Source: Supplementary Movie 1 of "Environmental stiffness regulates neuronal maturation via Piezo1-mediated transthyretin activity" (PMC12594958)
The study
The authors grow primary hippocampal neurons from E17-18 rat embryos on soft (about 0.1 kPa) or stiff (about 10 kPa) polyacrylamide gels coated with poly-D-lysine and laminin. They test whether the stiffness of the surroundings, and the mechanosensitive ion channel Piezo1, affect how neurons mature electrically.

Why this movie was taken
It is the control, soft-gel condition in a set of four (control or Piezo1 knockdown, soft or stiff gel), at day 7 in culture. The label in the frames reads "Control cells on soft gel". The caption calls the cells wildtype controls; in the methods, knockdown controls received Cas9 and tracrRNA without a targeting guide. Cells are loaded with the calcium dye Rhod-4. Intensity is colour-coded (dark blue low, green higher), so a calcium change appears as a colour change in that cell. Single panel, widefield, 63x oil objective, 37 °C. Recordings are one image every 80 ms for about 40 s; playback is stated as 4x. Scale bar 10 µm.

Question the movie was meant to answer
Does the calcium signal in individual neurons change during the recording, and if so in which cells, when and how often?

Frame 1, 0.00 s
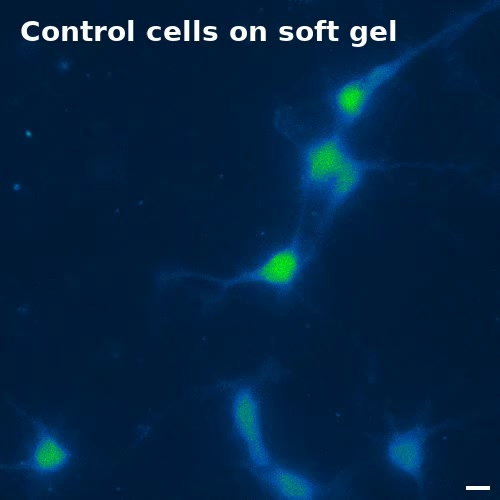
These are embryonic rat hippocampal neurons after a week on a gel about as compliant as very soft brain tissue, an age when channels and synapses are still being added. In a neuron at rest, pumps and exchangers hold cytosolic calcium near 100 nM. An action potential opens voltage-gated calcium channels, and calcium floods in within milliseconds, then is cleared over hundreds of milliseconds to seconds. Rhod-4 brightens as it binds that calcium, so a burst should appear as a fast rise and slower decay in the soma. The movie asks whether these control neurons, with Piezo1 intact, are mature enough to fire spontaneously; Piezo1 itself also passes calcium, so not every rise need be a spike.

About eight cell bodies carry dye. Four lie in a chain, two of them touching, and thin neurites link or leave them, so contacts are plausible, though synapses cannot be seen. The somata differ: the end cells of the chain are brightest, the lower-right neuron dimmest. That could mean higher calcium, but dye loading and cell thickness in widefield would do the same, and thin neurites look faint for that reason too. One frame cannot show who is active; each cell must be compared with its own baseline.

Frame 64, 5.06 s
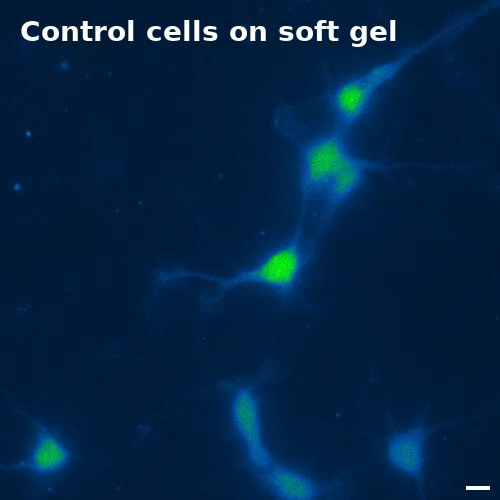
The neuron at the lower end of the chain begins a calcium rise, the first candidate event here. For nearly five seconds its soma stays close to its starting level. At 5.06 s the soma is in the first steps of a climb, and its long neurite, the side branch and a few very thin processes stand out more clearly. Soma and neurites brightening together within a frame or two of 80 ms suggests calcium entering across the whole cell, as when an action potential or short burst spreads through it and opens voltage-gated calcium channels. A Piezo1-driven influx or release from internal stores is possible, but I would expect either to start more locally or build more slowly. The next frames must show a decay to confirm a transient.

The touching pair, the upper chain neuron and the separate cells below show no matching rise. That argues against a general focus or illumination change, and against synchronous network firing at this moment, although visible neurites link the chain.

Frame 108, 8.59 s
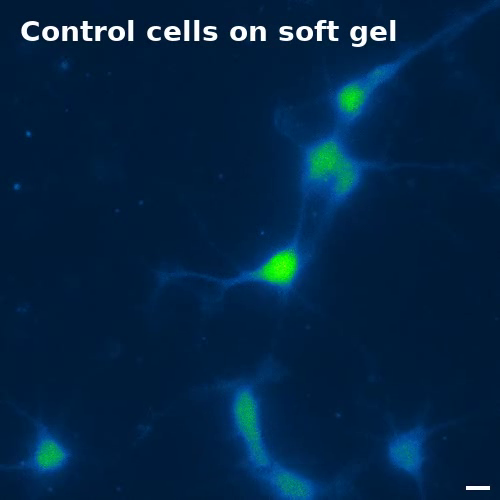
The first neuron is now clearing calcium from its thin processes, which strengthens the case for a real transient. Most of the rise in the lower chain neuron comes just after 5.06 s: the soma reaches a plateau by about 5.4 s, some 400 ms after onset, so a short burst is more likely than one spike. Its neurite toward the touching pair brightens too, yet neither cell there follows. The long neurite and side branch then lose half of their rise in about a second and most of it within three. The soma barely declines and at 8.59 s is still near its peak. Thin neurites have much more membrane per volume, so pumps and exchangers probably empty them sooner than the cell body; slow unbinding from dye and buffers, or weak continued firing, could also hold the soma up.

A second candidate event starts at the very end. The elongated neuron below stays at baseline through 8.5 s, then at 8.59 s its soma and the fine processes at its upper end brighten together, again suggesting spike-driven entry. It follows the first by about three and a half seconds, far longer than the milliseconds of synaptic transmission, so direct drive by the first burst's onset is unlikely. The other neurons show no clear rise.

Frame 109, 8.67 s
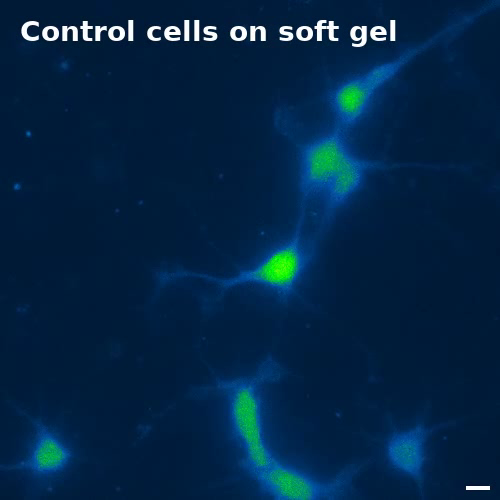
The elongated neuron is now in the steep phase of its calcium rise: within one 80 ms frame its whole soma brightens further, and thin processes at its upper end become clearer. A jump this fast and widespread fits one or more action potentials opening voltage-gated channels across the cell. Release from internal stores would usually spread more slowly. Piezo1 could have supplied a depolarising trigger, but nothing here tests that.

The cell body adjoining its lower end joins in this frame, one frame after the elongated soma, and a process leading from it toward the lower-right neuron becomes visible. That process had already begun to brighten with the elongated soma. If these are two neurons, the elongated one probably leads through a synapse, a gap junction or shared input. They could also be two swellings of one cell, because calcium builds faster in a thin process than in a thick body, which alone could delay the adjoining one.

The lower chain neuron stays bright and the remaining somata show no comparable jump, so this event is local, not network-wide.

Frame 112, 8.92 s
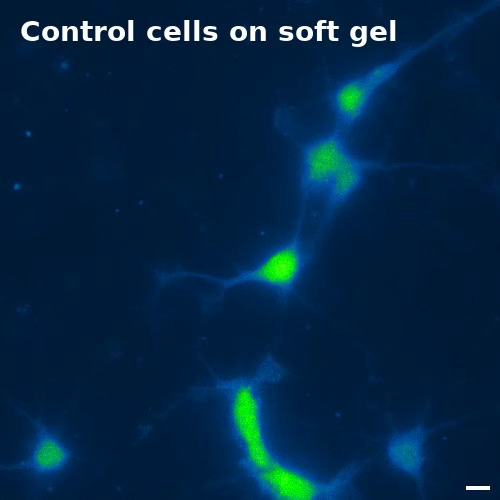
The elongated neuron and its adjoining cell body are still loading calcium, so this is probably a short burst of spikes or a sustained depolarisation. A single action potential lets calcium in for only a few milliseconds, and the Rhod-4 signal would then be expected to level off within a frame or two. Here both bodies brighten in each frame to 8.92 s, a climb of about 300 ms since the event began. Diffusion of calcium from the membrane into the deep cytoplasm and nucleus could stretch the rise somewhat.

The adjoining body keeps climbing about one frame behind the elongated one, which favours tight coupling, drive from the elongated cell or a single cell with a slower-filling thick end, without separating these. The flattened processes at the upper end and the process toward the lower-right neuron also strengthen, so calcium is raised in the neurites as well. The lower-right neuron itself does not rise: any input it receives is probably absent or below spike threshold, which this dye would miss. The lower chain neuron remains high, and the others stay at baseline.

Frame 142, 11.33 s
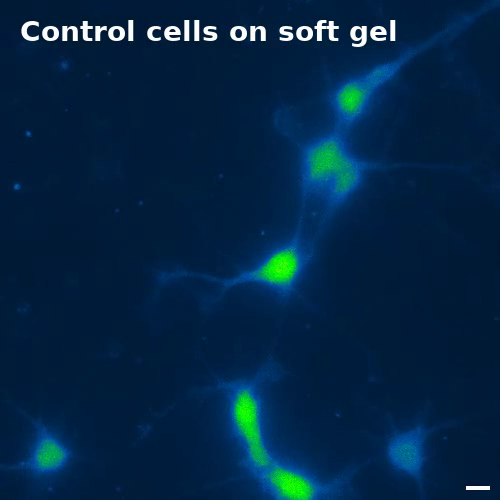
The elongated neuron and its adjoining cell body have stopped loading calcium and are now clearing it, so the second event has the fast rise and slower fall expected of a burst-driven transient. No abrupt step up appears after about 9.2 s, so the burst has probably ended. The flattened processes at the upper end fade first, along with the process toward the lower-right neuron, losing half of their rise in about a second. The thin waist of the elongated soma dims at a similar pace, while the thick part of that soma stays almost level. That order fits membrane pumps and sodium-calcium exchangers emptying high-surface, low-volume compartments sooner. Thick regions hold more calcium per area of membrane. A nuclear store sealed behind its envelope is a less likely cause, because calcium crosses the nuclear envelope freely in cultured hippocampal neurons [PMC1950097].

The two bodies do not decline alike: the adjoining one falls steadily from about 9.2 s. They may differ in thickness or extrusion, or the elongated one may still receive some calcium. The lower chain neuron's soma is still bright over five seconds after its peak, so slow clearance or continued weak firing both remain possible. The other neurons stay at baseline, so the burst recruited no visible followers.

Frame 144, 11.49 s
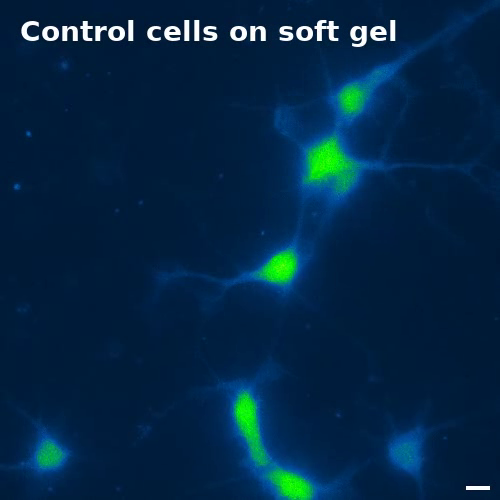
The larger cell of the touching pair has started a calcium transient, the third event here and the first in this pair. Its soma brightens in both successive 80 ms steps, while its rightward process, a branch rising from it and the flattened process on the opposite side strengthen together. Near-simultaneous entry into soma and neurites again favours action potentials opening voltage-gated channels; the second step suggests more than one spike, although dye and diffusion lag could contribute.

The smaller cell pressed against it rises only slightly, which out-of-focus light from its neighbour could explain. Contact alone therefore does not make them fire equally, and strong gap-junction coupling looks unlikely. Fine processes also appear around the upper chain neuron, but its soma barely changes, so they probably belong to the active cell.

The lower chain neuron and the elongated neuron show no new rise. The onset comes nearly three seconds after the elongated neuron's, too late for direct fast synaptic drive from that onset.

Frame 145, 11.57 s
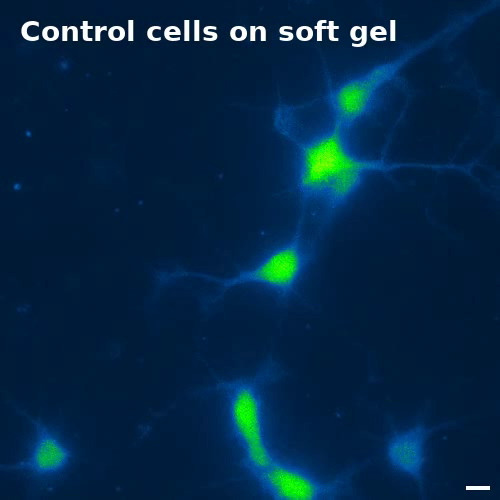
The larger cell of the touching pair is still loading calcium. Its soma brightens in a third successive 80 ms step, the centre now being the brightest part, so a short burst or sustained depolarisation is more likely than a single spike, with diffusion into the deep cytoplasm and nucleus adding some lag. Calcium is also rising far from the soma: the rightward process and its side branches sharpen to their distal fork, as does the flattened process on the opposite side with its fine extensions. That reach fits spikes invading the arbor better than a local Piezo1 influx, though Piezo1 could still have triggered it.

The smaller cell pressed against it brightens only faintly, weakest on its far side, as light spilling from the active cell would look, so strong electrical coupling remains unlikely. Thin processes beside the upper chain neuron strengthen while that soma lifts only slightly, mostly on the side facing the active cell, so they are probably neurites of the active cell passing it. The remaining neurons show no new onset, so this burst has no visible followers yet.

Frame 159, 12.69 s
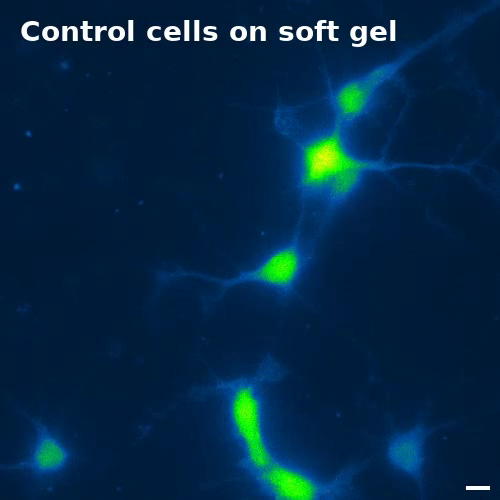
The elongated neuron fires again, the first repeat event by one cell here. Its soma sits on the falling phase until 12.53 s. By 12.69 s the soma and dimmed waist brighten, and the flattened processes at the upper end reappear. This resembles its first onset and again fits spike-driven entry, about four seconds later and before the thick soma has cleared, so the new calcium adds to what remains. The adjoining body and its process toward the lower-right neuron rise with it, which strengthens the case for tight coupling or a single cell. The lower-right neuron again does not follow.

In the touching pair, the larger cell's soma climbs to a peak by about 12 s and then starts to ease while staying high, and its flattened process fades faster, so net loading has probably ended. The elongated neuron's onset follows this cell's by over a second, too late for direct fast synaptic drive from that onset.

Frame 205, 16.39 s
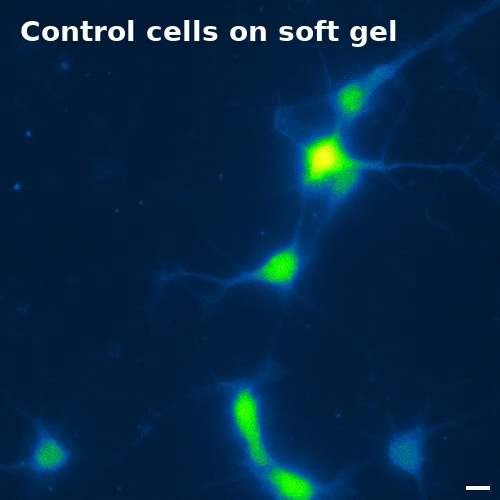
The larger cell of the touching pair fires again, its second event, roughly three seconds after its first. Its soma eases until about 14.2 s, then jumps from 14.3 s. By 14.5 s the soma reaches its highest level so far, and the flattened process, rightward process and fine branches strengthen together, which again fits spike-driven entry across the arbor. The new calcium lands on what the first burst left, so the peak stacks higher. Clearance follows: the thin processes fade first, and the soma is dimmer by 16.4 s but still above its level before this burst. The smaller cell again stays nearly level.

The elongated neuron and adjoining body meanwhile clear their second transient together, waist and end processes fading first. They do not fire within about two seconds of this burst, so their earlier onset, just over a second after the larger cell's first, was probably coincidental. Two units now repeat at different intervals, suggesting independent spontaneous firing. The lower chain neuron's soma drifts down with no new step in its processes, so its early event has not recurred.

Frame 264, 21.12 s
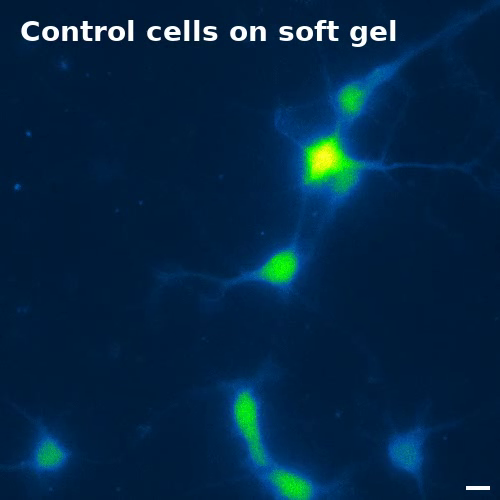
The larger cell of the touching pair fires a third time and begins to clear again, making it the most active unit so far. Its soma is still falling until about 18.4 s. By 18.8 s it is much brighter, at its highest peak yet, and the flattened process, the rightward process and the stalk toward the upper chain neuron strengthen with it, as in its earlier bursts. Its onset comes about four seconds after the second, against roughly three before, so the rhythm is loose. By 21.1 s the soma has lost much of this rise but is still above its level before the burst, which was itself above the level before the second. Calcium is therefore still stacking, because pumps and exchangers probably remove each load more slowly than new bursts arrive. Persistent sodium current or fluctuating synaptic input could set this pace; the movie cannot tell.

The smaller cell and upper chain neuron again show no clear transient. The elongated neuron and adjoining body only keep clearing, more than eight seconds after their second event. The lower chain neuron's soma dims steadily, favouring slow clearance over continued firing.

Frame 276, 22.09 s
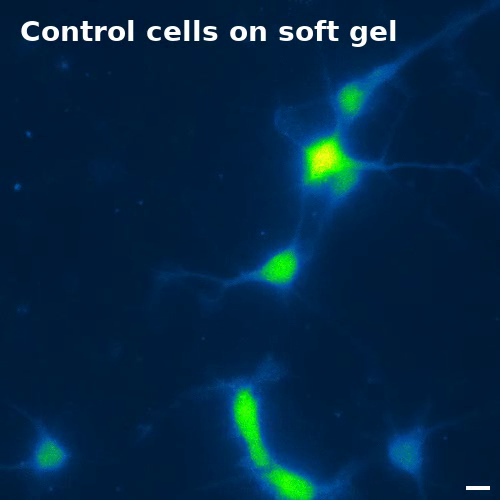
The elongated neuron fires for a third time, and its irregular timing points to spontaneous firing without a fixed pacemaker. Its soma stays level or falls slightly through 21.85 s. By 22.09 s the soma and waist are brighter and the flattened processes at its upper end sharpen, a jump within about 160 ms that again fits spikes opening voltage-gated channels along the cell. The gap is about nine seconds, against four before, so random synaptic input or drifting excitability is more likely to set the pace than a regular intrinsic rhythm.

The adjoining body joins for the third time out of three, roughly one 80 ms frame behind, and its process toward the lower-right neuron brightens too. The two therefore act as one functional unit with the elongated soma leading, whether coupled or a single cell whose thick end fills later. The lower-right neuron again does not follow. The larger cell of the touching pair dims, with no new burst; its third onset was over three seconds earlier. The lag between these two units keeps changing, which further supports independent firing.

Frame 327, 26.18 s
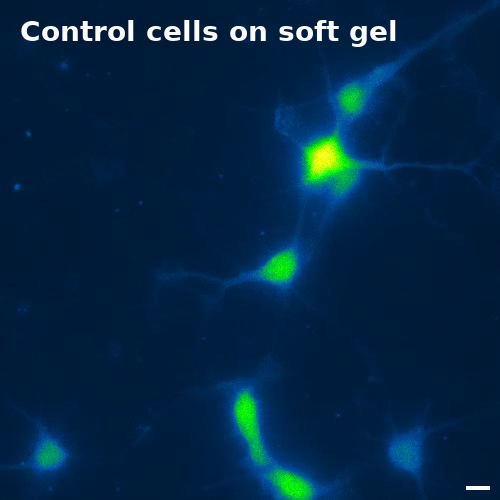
The larger cell of the touching pair fires a fourth time and then, in the last frame here, starts a fifth burst, while the elongated neuron finishes its third and clears. The larger cell's soma is still falling at 23.1 s. By 23.45 s it is clearly brighter, and its flattened and rightward processes strengthen with it, the same whole-cell pattern as before. It then dims for nearly three seconds. At 26.18 s soma, flattened process and rightward process all step up within a single 80 ms frame, as at its earlier onsets, so new calcium enters before the fourth load is cleared.

The gaps between its onsets are now about three, four, five and three seconds. That looks irregular, and gives no sign that calcium-activated potassium current or sodium channel inactivation is progressively slowing the cell. The level just before this fifth onset is slightly above the level before the fourth, so extrusion still lags behind entry.

The elongated neuron fired first this time, over a second before the larger cell's fourth burst, whereas the larger cell led near 12 s; the reversed order again favours independent firing. The elongated neuron's end processes and waist fade while its thick parts stay high. The other neurons show no clear transient.

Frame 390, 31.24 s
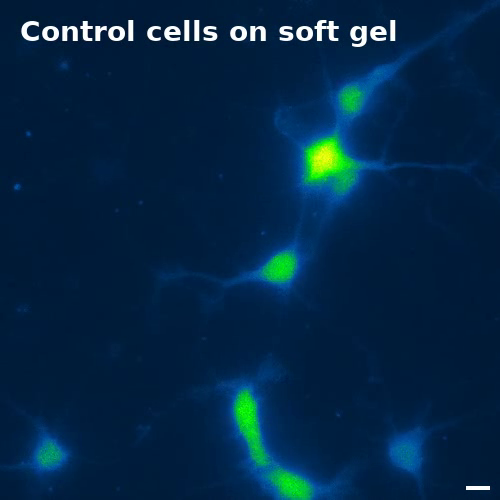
The larger cell of the touching pair completes its fifth burst and fires a sixth, and the elongated neuron then fires its fourth after a long quiet spell. The larger cell peaks by about 26.4 s, clears for three seconds, and from 29.8 s its soma, flattened process and rightward process brighten together again. The sixth onset comes under four seconds after the fifth. Its peak is lower than the ones before, which could mean fewer spikes, less calcium entry per spike or dye bleaching.

The elongated neuron's soma and waist clear slowly until 31.0 s. By 31.24 s both are brighter again and the flattened processes at its upper end reappear, its usual whole-cell pattern and probably spike-driven. The adjoining body joins for the fourth time out of four, but later than before: the elongated soma is already near its peak when the adjoining one is just starting, roughly 150 ms behind. A lag that lengthens is easier to explain with two coupled cells than with one, though weaker entry into a thick body could also delay the signal. The lower-right neuron stays level. The elongated neuron's gap is about nine seconds, close to the previous one, so the case against a regular rhythm rests mainly on its short first gap.

Its onset follows the larger cell's by over a second, whereas near 22 to 23 s it led, again favouring independence. The other neurons show no transient; their slow dimming could be bleaching.

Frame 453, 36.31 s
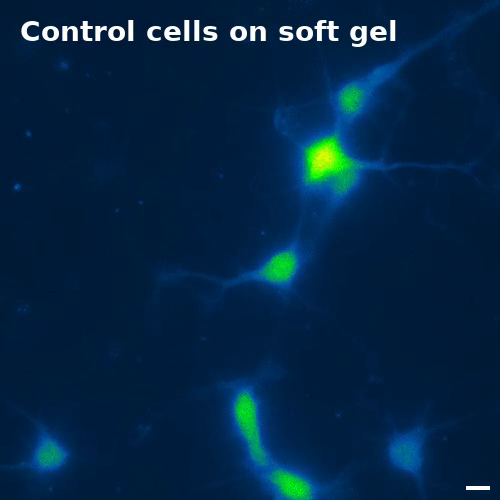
The larger cell of the touching pair fires a seventh burst, while the elongated neuron clears its fourth. The larger cell's soma falls steadily until about 34.7 s, to its lowest level since its second burst. From 34.8 s the soma, the flattened process with its fine extensions and the rightward process brighten together, peaking within about half a second, and by 36.3 s the soma is already dimming. That whole-cell pattern fits another spike-driven entry, starting from a lower floor because pumps and exchangers had longer to work. The gap is about five seconds, after three, four, five, three and under four, so the cell repeats on a loose rhythm with no clear slowing. The peak is again lower than the last, which could reflect a smaller burst, the lower floor or dye bleaching.

The elongated neuron is still bright at 32.1 s, then its end processes and waist fade over two to three seconds. The adjoining body and its process dim too, the same order as before. Neither shows a new rise when the larger cell fires, again favouring independence. The remaining neurons show no clear transient.

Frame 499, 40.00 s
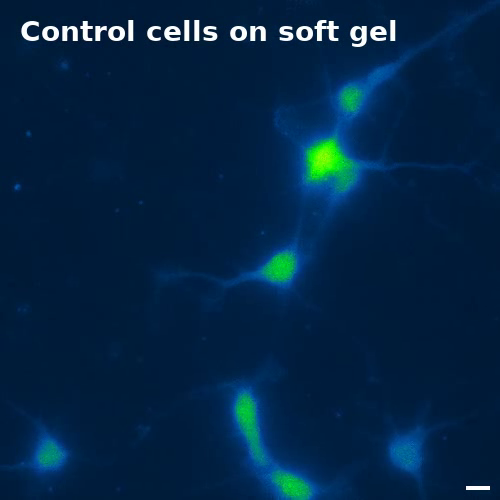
The larger cell of the touching pair is now clearing calcium, and this decay completes its seventh burst. Its soma dims continuously to 40 s without another step, while the flattened process and fine extensions fade sooner. Pumps and exchangers probably export what entered through voltage-gated channels, the thick soma emptying last. The elongated neuron and its adjoining body dim slightly together and do not fire again, almost nine seconds after their fourth onset.

Over 40 s, then, the larger cell fires seven times, the elongated unit four times and the lower chain neuron once; the others show no clear transient. These week-old control neurons on soft gel include spontaneously active cells, but I see no network-wide synchrony, and subthreshold input or single spikes could be missed. That fits an early stage: in mouse hippocampal cultures, bursts emerge around day 7 and correlation between sites strengthens from day 7 to day 14 [PMC4320829]. Whether Piezo1 or stiffness sets this activity cannot be read from one field and needs many more cells.

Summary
Neurons hold resting calcium low with pumps and exchangers. Spikes open voltage-gated channels, and Rhod-4 reports the calcium that enters. In this field, a few week-old neurons probably fire spontaneous bursts while their neighbours stay quiet. The lower chain neuron fires once, at about 5.0 s. The elongated neuron and its adjoining body rise near 8.6, 12.6, 21.9 and 31.1 s. The larger cell of the touching pair rises near 11.4, 14.3, 18.5, 23.2, 26.2, 29.8 and 34.8 s.

Soma and neurites brighten almost together. Thin processes then lose half their rise in about a second, while thick somata take several seconds or longer. This fits faster extrusion where membrane area is large relative to volume. New bursts arrive before the somata have emptied, so calcium stacks, and at 40 s both repeatedly active units remain above their starting level. The lag between the two units keeps changing, which suggests they fire independently. Piezo1 could contribute to triggering, but nothing here tests it.

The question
Yes, calcium changes in individual neurons, and the movie answers this clearly. The larger cell of the touching pair shows seven events, the elongated neuron and its adjoining body four shared events, and the lower chain neuron one. The best evidence is the elongated unit's rise by 8.92 s and the larger cell's by 11.57 s, compared with 0 s, and the larger cell's later steps at 26.2, 29.8 and 34.8 s, each in soma and processes together. The smaller touching cell and the upper chain neuron lift only faintly with the larger cell's bursts, as spilled light and crossing processes would explain, and the two lower side neurons show no transient. Single spikes could be missed, and slow dimming of the quiet cells, probably bleaching, makes decays look faster. In the companion movies, control cells on stiff gel show no such transients, while Piezo1-knockdown cells on both gels do, but one field per condition cannot establish a Piezo1 or stiffness effect.

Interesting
First, the adjoining body joins the elongated neuron four times out of four, about 50 to 150 ms behind and latest in the fourth event, whereas the touching pair does not fire together. They could be two cells, the elongated one leading through a synapse or gap junction, or one cell with a slow-filling thick end. I am confident of the co-activity and fairly confident of the order, not of the cause. Nuclear and membrane staining, dye filling or paired recording with synaptic and gap-junction blockers would separate these.

Second, the larger cell repeats every three to five seconds without clear slowing, and its peaks grow to the third burst and then shrink. Falling burst size, lower calcium entry per spike or dye bleaching could explain the shrinking. My confidence in the cause is low. Longer recordings with patch clamp, a ratiometric dye and synaptic blockers would test this.

Third, flattened processes on both active units brighten with each burst and fade before the soma. They may be growth cones, where spike-driven calcium could influence outgrowth. These signals are unlike the slow growth-cone waves of cultured hippocampal neurons, which took about 20 s to peak [PMC4061854]. The signal change is clear, but their identity is a guess. Actin and tubulin labelling, with time-lapse growth imaging with and without tetrodotoxin, would test it.

